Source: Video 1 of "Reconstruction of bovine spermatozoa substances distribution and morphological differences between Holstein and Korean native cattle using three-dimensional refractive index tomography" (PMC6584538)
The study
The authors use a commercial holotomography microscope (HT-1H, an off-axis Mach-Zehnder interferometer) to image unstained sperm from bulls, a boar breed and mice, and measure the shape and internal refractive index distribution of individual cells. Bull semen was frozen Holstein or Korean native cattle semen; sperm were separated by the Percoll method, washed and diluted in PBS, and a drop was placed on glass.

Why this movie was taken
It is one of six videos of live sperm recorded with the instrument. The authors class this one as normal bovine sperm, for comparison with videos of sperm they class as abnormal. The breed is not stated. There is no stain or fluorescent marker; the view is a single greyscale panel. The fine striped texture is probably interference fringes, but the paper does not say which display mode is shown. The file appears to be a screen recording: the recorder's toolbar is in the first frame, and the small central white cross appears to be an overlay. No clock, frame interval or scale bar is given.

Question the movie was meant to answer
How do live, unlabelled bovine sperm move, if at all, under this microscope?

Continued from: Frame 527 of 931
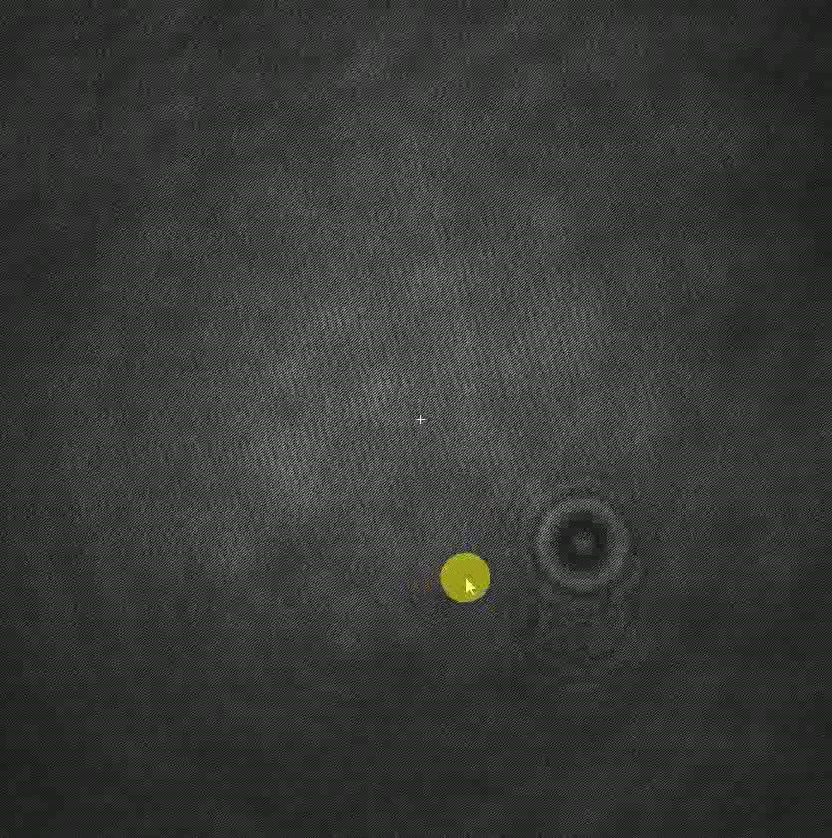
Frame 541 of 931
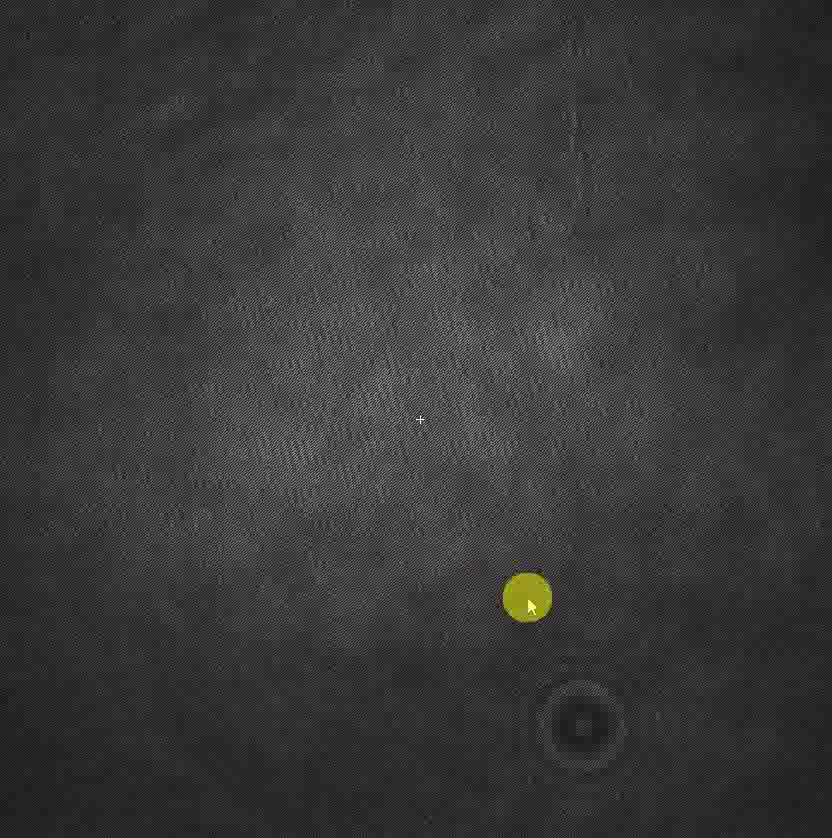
The ringed body is probably carried by the stage, and a sperm comes back into view as the stage reverses. The body holds still at first, then travels straight back along the line by which it came, speeding up and then slowing. Its rings keep a nearly constant width, which indicates little change in depth, and no tail appears, so it is either a particle or a poorly resolved cell that is not propelling itself.

A dense, narrow head, probably seen edge-on, appears at the edge where the followed sperm had been lost. A thin, slightly wavy line ending in a faint, broad outline then lies there, probably the same cell's flagellum and its head turned face-on. The change from dense streak to faint paddle supports turning about the long axis. This is probably the followed sperm brought back, although it was out of view too long to be certain. One clear view of the tail cannot show beating.

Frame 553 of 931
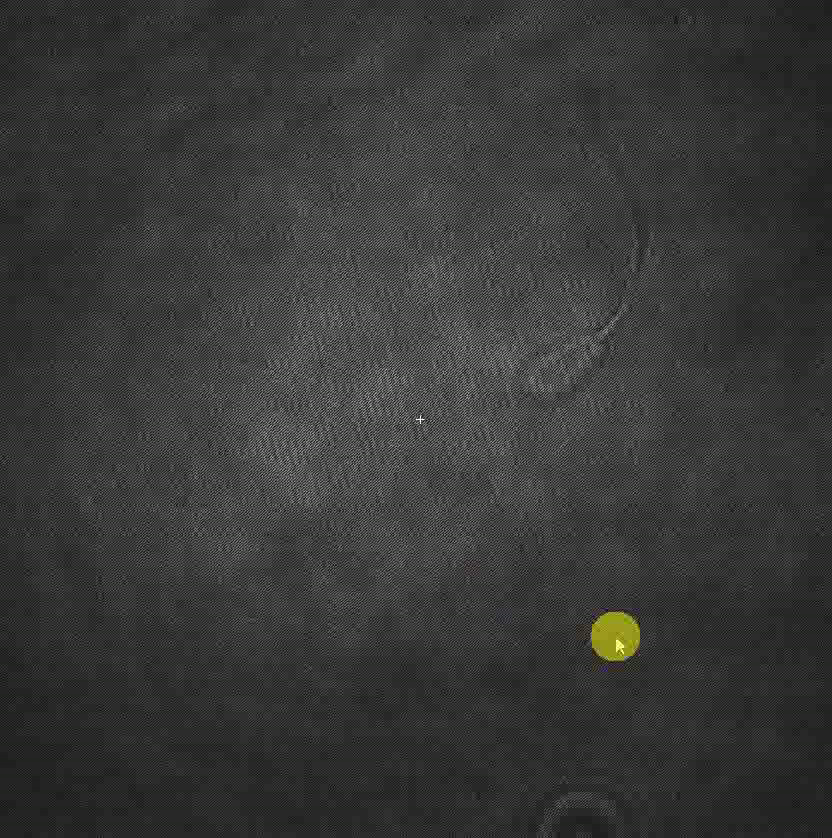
The sperm that has just come into view actively bends its flagellum, with head and tail now visible together. Its head first appears as a narrow oblique streak, swings more in line with its tail as a sharp double line, then swings back as a broad, smooth paddle joined to a deeply curved tail. The ringed body, after a quick initial shift, stays still throughout, so stage motion or bulk flow cannot easily explain this swinging. Dynein-driven bending with head recoil fits better, while the change from narrow to broad supports turning about the long axis.

Forward progress is small: the head tip advances, then returns close to its earlier level as the head swings aside. Whether the cell is briefly attached or in a mostly sideways phase of its stroke is unclear.

The thin wavy line I called a flagellum was probably this cell's tail, because the head reappears about where the ringed body's shift would have carried it. The unchanged copies of the line that linger beside the moving cell are compression residue.

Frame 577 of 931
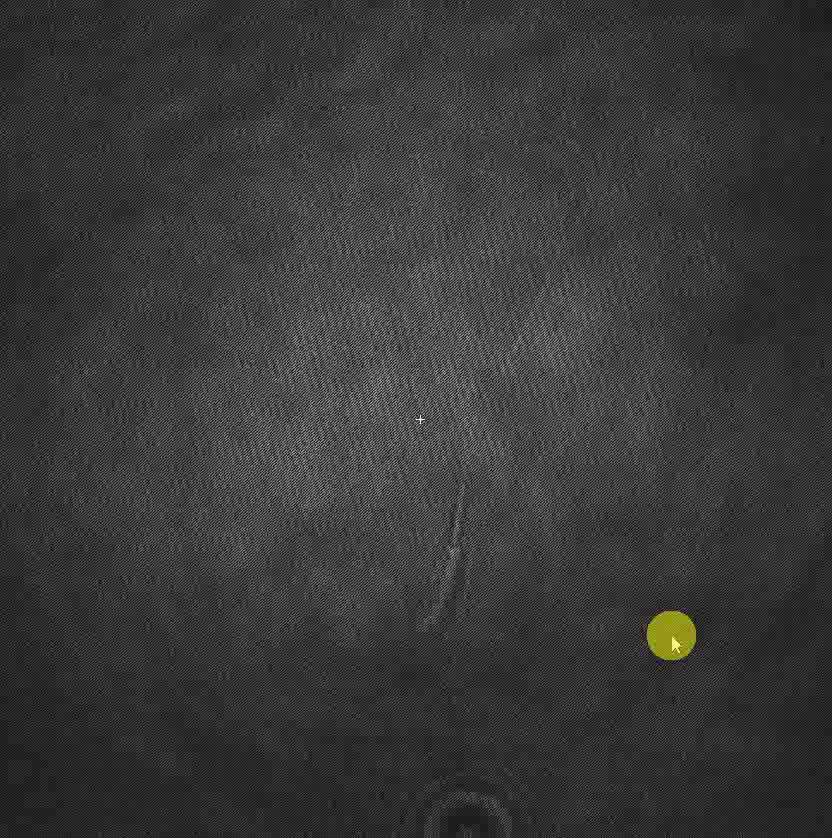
The sperm whose attachment was uncertain is swimming freely, or has come loose, and beats its way head-first. While the ringed body stays still, the sperm's neck advances by just over one head length. The ringed body then slides sideways in one quick step, taking the sperm's surroundings with it, so stage motion or flow adds to the displacement there. Measured against that body, the sperm still gains roughly two to three head lengths overall, mostly at right angles to the slide, which passive carriage cannot easily explain.

The flagellum goes from a deep arc to a nearly straight front section, and this section tilts first to one side of the swimming path, then the other, and partly back. Such reversals fit dynein activity alternating across the axoneme, with the head recoiling. The head changes from a broad paddle to a thin edge, to a faint paddle and back to a narrow shape, again favouring rolling or rocking. A small bright spot where head meets tail is probably the dense neck region.

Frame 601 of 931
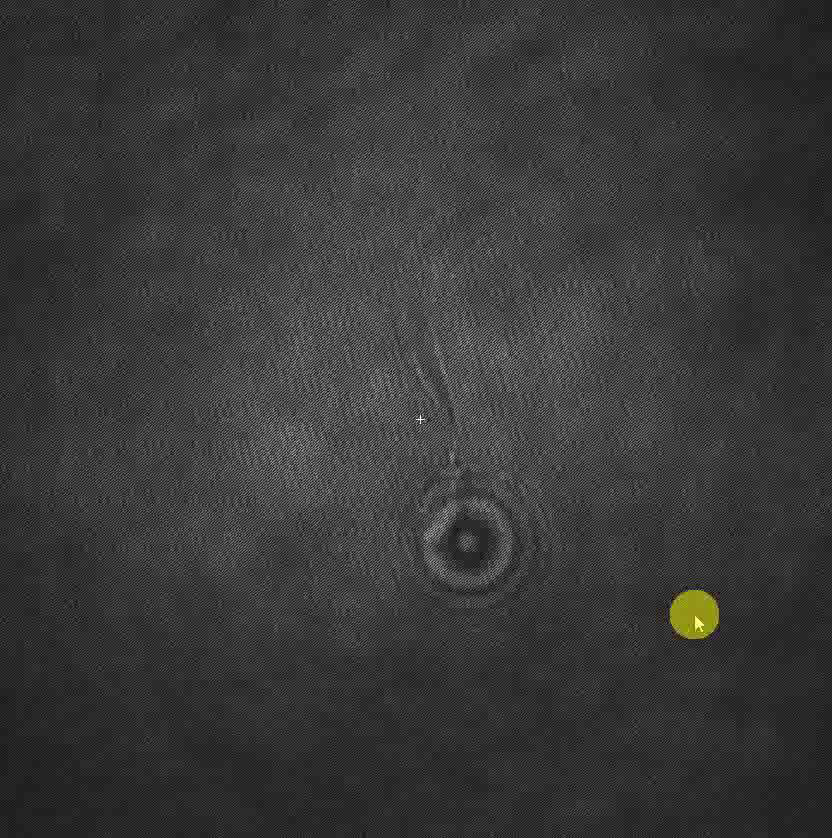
The sperm keeps swimming head-first even though it seems to be carried tail-first across the field. The ringed body is swept the same way but much farther, so stage motion or flow accounts for the apparent retreat. Measured against that body, the sperm's neck gains roughly two to three head lengths. Most of this comes before the body stops moving; the later gain looks smaller, though blurring makes that uncertain.

The flagellum briefly shows nearly its whole length in one shallow curve leaning to one side, its front part thicker and straighter, probably the stiffer midpiece. It then slants to the opposite side, while the head goes from narrow to faint and broad. This again fits alternating dynein-driven bending with head recoil and turning.

By the end, the head probably overlaps the body's outer rings. The body does not visibly move as the sperm arrives, and its defocus suggests a different depth, so overlap need not mean contact.

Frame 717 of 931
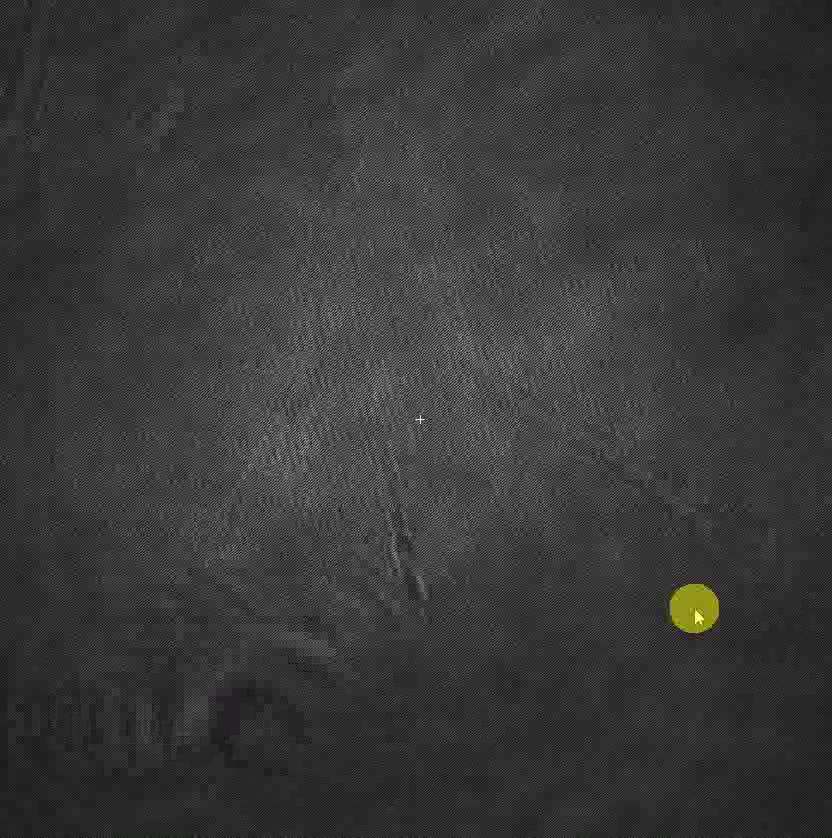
The followed sperm keeps swimming freely, while a second is probably held by its head and beats in place. The swimmer passes the ringed body without stopping, its head emerging about two to three head lengths beyond as both are carried backward by stage motion. This weakens the case for contact. Its head goes from a faint, broad paddle to a sharp edge-on outline, again consistent with turning.

The ringed body then leaves view, but the swimmer can be followed on, with a straight, thick front segment. It advances about two and a half head lengths in some 24 frames while a new, larger ringed object stays still, its front section swinging to either side. Over the same time the second sperm's neck holds position as its tail goes from an S-curve to a straighter, angled shape, as dynein-driven beating around an attached head would produce.

Finally, the large rings slide sideways by about two head lengths. The sharp, oppositely slanted filament is the swimmer, carried along and in another phase of its beat. The second sperm's faint trace in the old place is then probably compression residue. A further blurred head comes in at one corner during the same slide, so it too is probably carried.

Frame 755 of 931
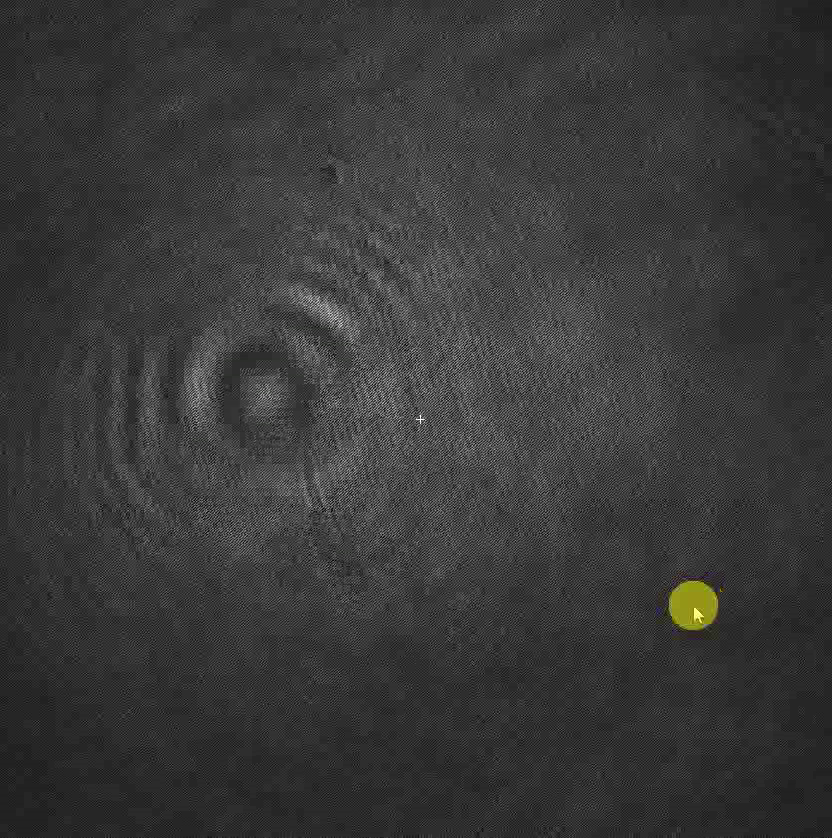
The swimmer keeps driving itself head-first even as its surroundings are swept backward. Midway, the ringed body is displaced abruptly while the sperm is carried the same way, but less far, again suggesting stage motion or flow. Against that body, the sperm's neck gains roughly three to four head lengths over the interval. The strongest evidence comes later: the body stays still while the neck advances about one head length, which shared drift cannot explain. The sperm crosses the outer rings without stopping, so it is probably passing at another depth.

The cell's visible axis repeatedly swings to opposite sides of its path, consistent with dynein-driven bends reversing and the head recoiling. Its head goes from a sharp double outline to a thin bright streak, then a faint, broader paddle, favouring continued rolling or rocking, though a focus change could contribute.

The second sperm's old trace vanishes early, confirming it as compression residue. A line at the field's edge is probably that cell's tail, displaced along with the rings rather than swimming, which fits attachment.

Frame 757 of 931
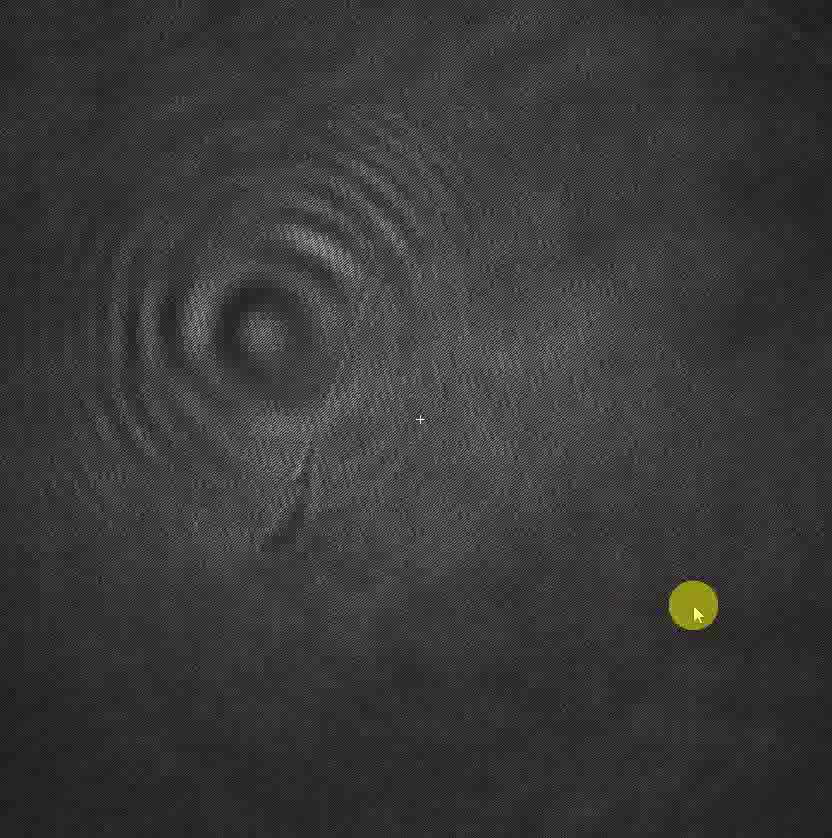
The sperm probably keeps swimming head-first through another reversal of its beat while its surroundings are swept backward again. The ringed body jumps early in the interval and then nearly stops. The sperm's neck, as far as it can be located, is carried the same way but much less, leaving a net gain of roughly half to one head length against the body. Because the body moves, this is weaker evidence of thrust than the advance beside a still body just before.

The stronger sign of activity is the change in the cell's angle. Its visible front part tilts from one side of the swimming path to the other, which simple translation by stage or fluid cannot produce. Dynein-driven bending with head recoil probably explains it. The probable head goes from a faint paddle to a narrower, darker patch, consistent with rolling or rocking, but compression blurs its outline. With the distal tail unresolved, wave travel cannot be followed.

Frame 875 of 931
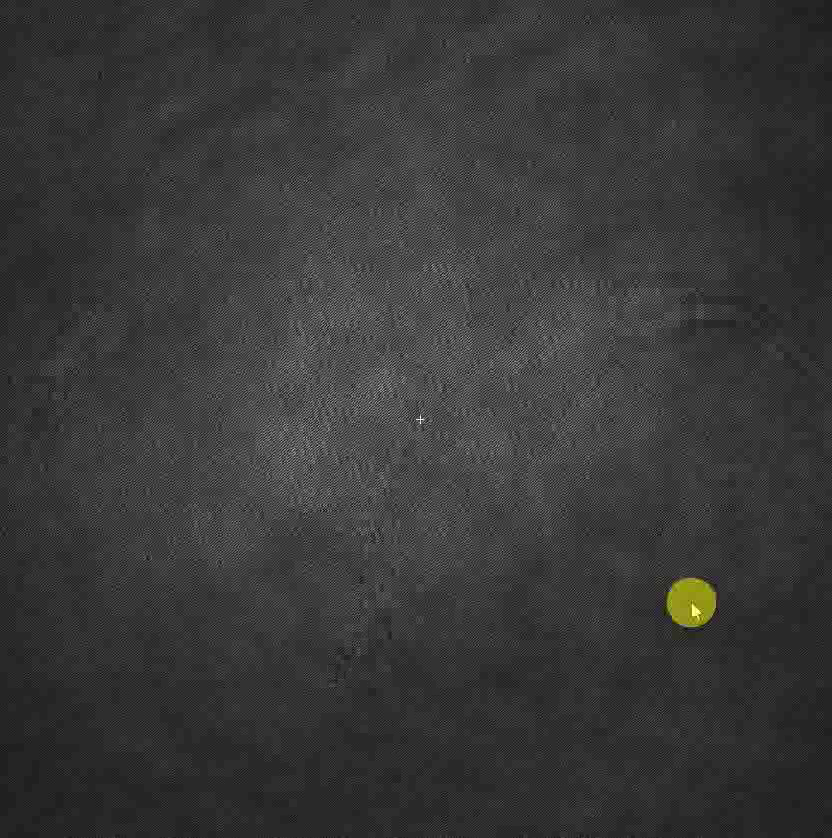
The followed sperm keeps beating and swimming, while the stage is moved repeatedly to hold it in view. The ringed body is first swept far back and the sperm's head shifts only a little the same way, a net gain of roughly two to three head lengths. Its straight front segment, probably the stiff midpiece, then meets a tail bent to one side. The head swings to either side and changes between dense streak and faint paddle. The cell fades briefly, probably leaving focus, then reappears and by the end is near the centre, its head going from broad to narrow.

A second sperm shows a broad, face-on head and a tail that stays curved to one side. It is displaced in straight runs, first across the field and then about two and a half head lengths tail-first. The swimmer shifts the same way during these runs, so the second cell is carried, not swimming, and is probably stuck to the glass. A paddle-shaped head near the far edge also appears.

Beside the second sperm's tail, a dense, out-of-focus body turns through a wide angle within about 20 frames, changing from a ring to a thick bar and back, then leaves. It is probably another sperm head, rolling or tumbling, though no tail is clear.

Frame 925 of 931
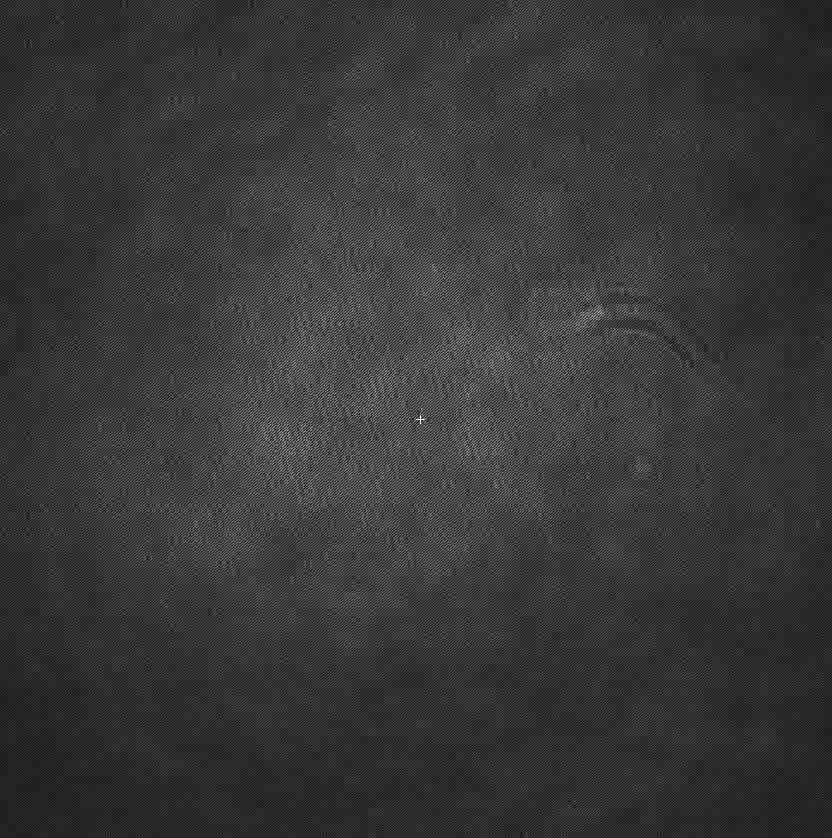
The paddle-headed sperm with the arched tail holds its place relative to everything around it, so it is probably stuck by its head, immotile, or beating too weakly to swim. It sharpens into a head, neck and arched tail. Its initial forward shift of over half a head length is shared by the face-on sperm near the far edge, which moves the same way by almost the same distance, so this is stage motion or flow. After that its neck, the distant cell and a small round body nearby all stay still for about 40 frames.

The front of its tail changes only slightly, between a gentle S-shape and a flatter arc. Weak dynein-driven bending about a fixed point could do this, but compression makes such small changes uncertain. The tail keeps curving to the same side and the head stays broad, so there is no clear reversal or rolling, unlike the swimmers.

At the end, the neck and the small round body shift together by about half a head length, again without propulsion. The faint swimmer near the centre is reduced to a thin line toward the edge and then lost, so its progress here cannot be measured.

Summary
Bull sperm swim by dynein-driven sliding of axonemal microtubules, which bends the flagellum and pushes the cell head-first; the molecular steps are known from other work and are not visible here. In frames 1–35, two sperm advance while a third beats its tail with its head fixed, probably attached. The focused swimmer leaves at about frame 97, and the operator searches the slide. From about frame 165 to 875, one focused sperm can be followed almost continuously, probably the same cell, because the stage is moved to keep it in view; only around frames 517–535 is it lost. Round and ringed bodies move along one straight line at a time with full stops, which marks the stage moves. Against them the swimmer gains ground throughout, its head swinging and alternating between broad and narrow views. Other sperm cross on different headings, one clearly faster (frames 381–401). In frames 793–925 a sperm with a persistently arched tail moves only when its surroundings do.

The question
The movie answers the question well for a few cells. Live bovine sperm swim head-first with bending flagella and swinging heads: frames 29–35 show progress past a head-fixed cell, and frames 205–225, 421–433, 553–577 and 673–697 show the followed cell gaining two to three head lengths per 20–24 frames, or in proportion, against passive bodies. Others beat in place (frames 29–51 and 673–697) or scarcely move (frames 877–923). The screen recorder's clock is visible only at the start and advances in half-second steps; its one full step spans about 12 frames, so the followed cell's net pace is probably about two and a half to three and a half head lengths per second. Beat frequency cannot be measured: bull sperm heads cross their path about 19 times a second in other work (PMC4667638), too fast for this frame rate. The fraction motile, the direction of rolling and the difference from abnormal sperm are also unresolved.

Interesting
First, swimmers' heads repeatedly change between broad and edge-on views (frames 5–35, 281–297, 553–577), whereas the stationary arched sperm keeps a broad head. In other work progressive bull sperm roll frequently, and tethering the head suppresses rolling (PMC8387022). I am fairly sure the swimmers turn, but this could be full rolling or rocking. Faster three-dimensional tracking of head and flagellum would tell them apart.

Second, the last sperm's tail stays curved to one side with little movement (frames 829–923). This might reflect calcium-biased asymmetric beating, low ATP, freezing damage or adhesion. My confidence that it does not propel itself is fairly high; in any cause, low. Longer recordings with calcium, ATP and viability indicators, on adhesive and non-adhesive glass, would help.

Third, the thick segment behind the head stays straighter than the tail beyond it (frames 61, 601, 793). The midpiece may be stiffer and limit bending near the head, though an edge-on head could mimic it. My confidence is low to moderate. Mitochondrial labelling with measurements of curvature along the flagellum would test this.

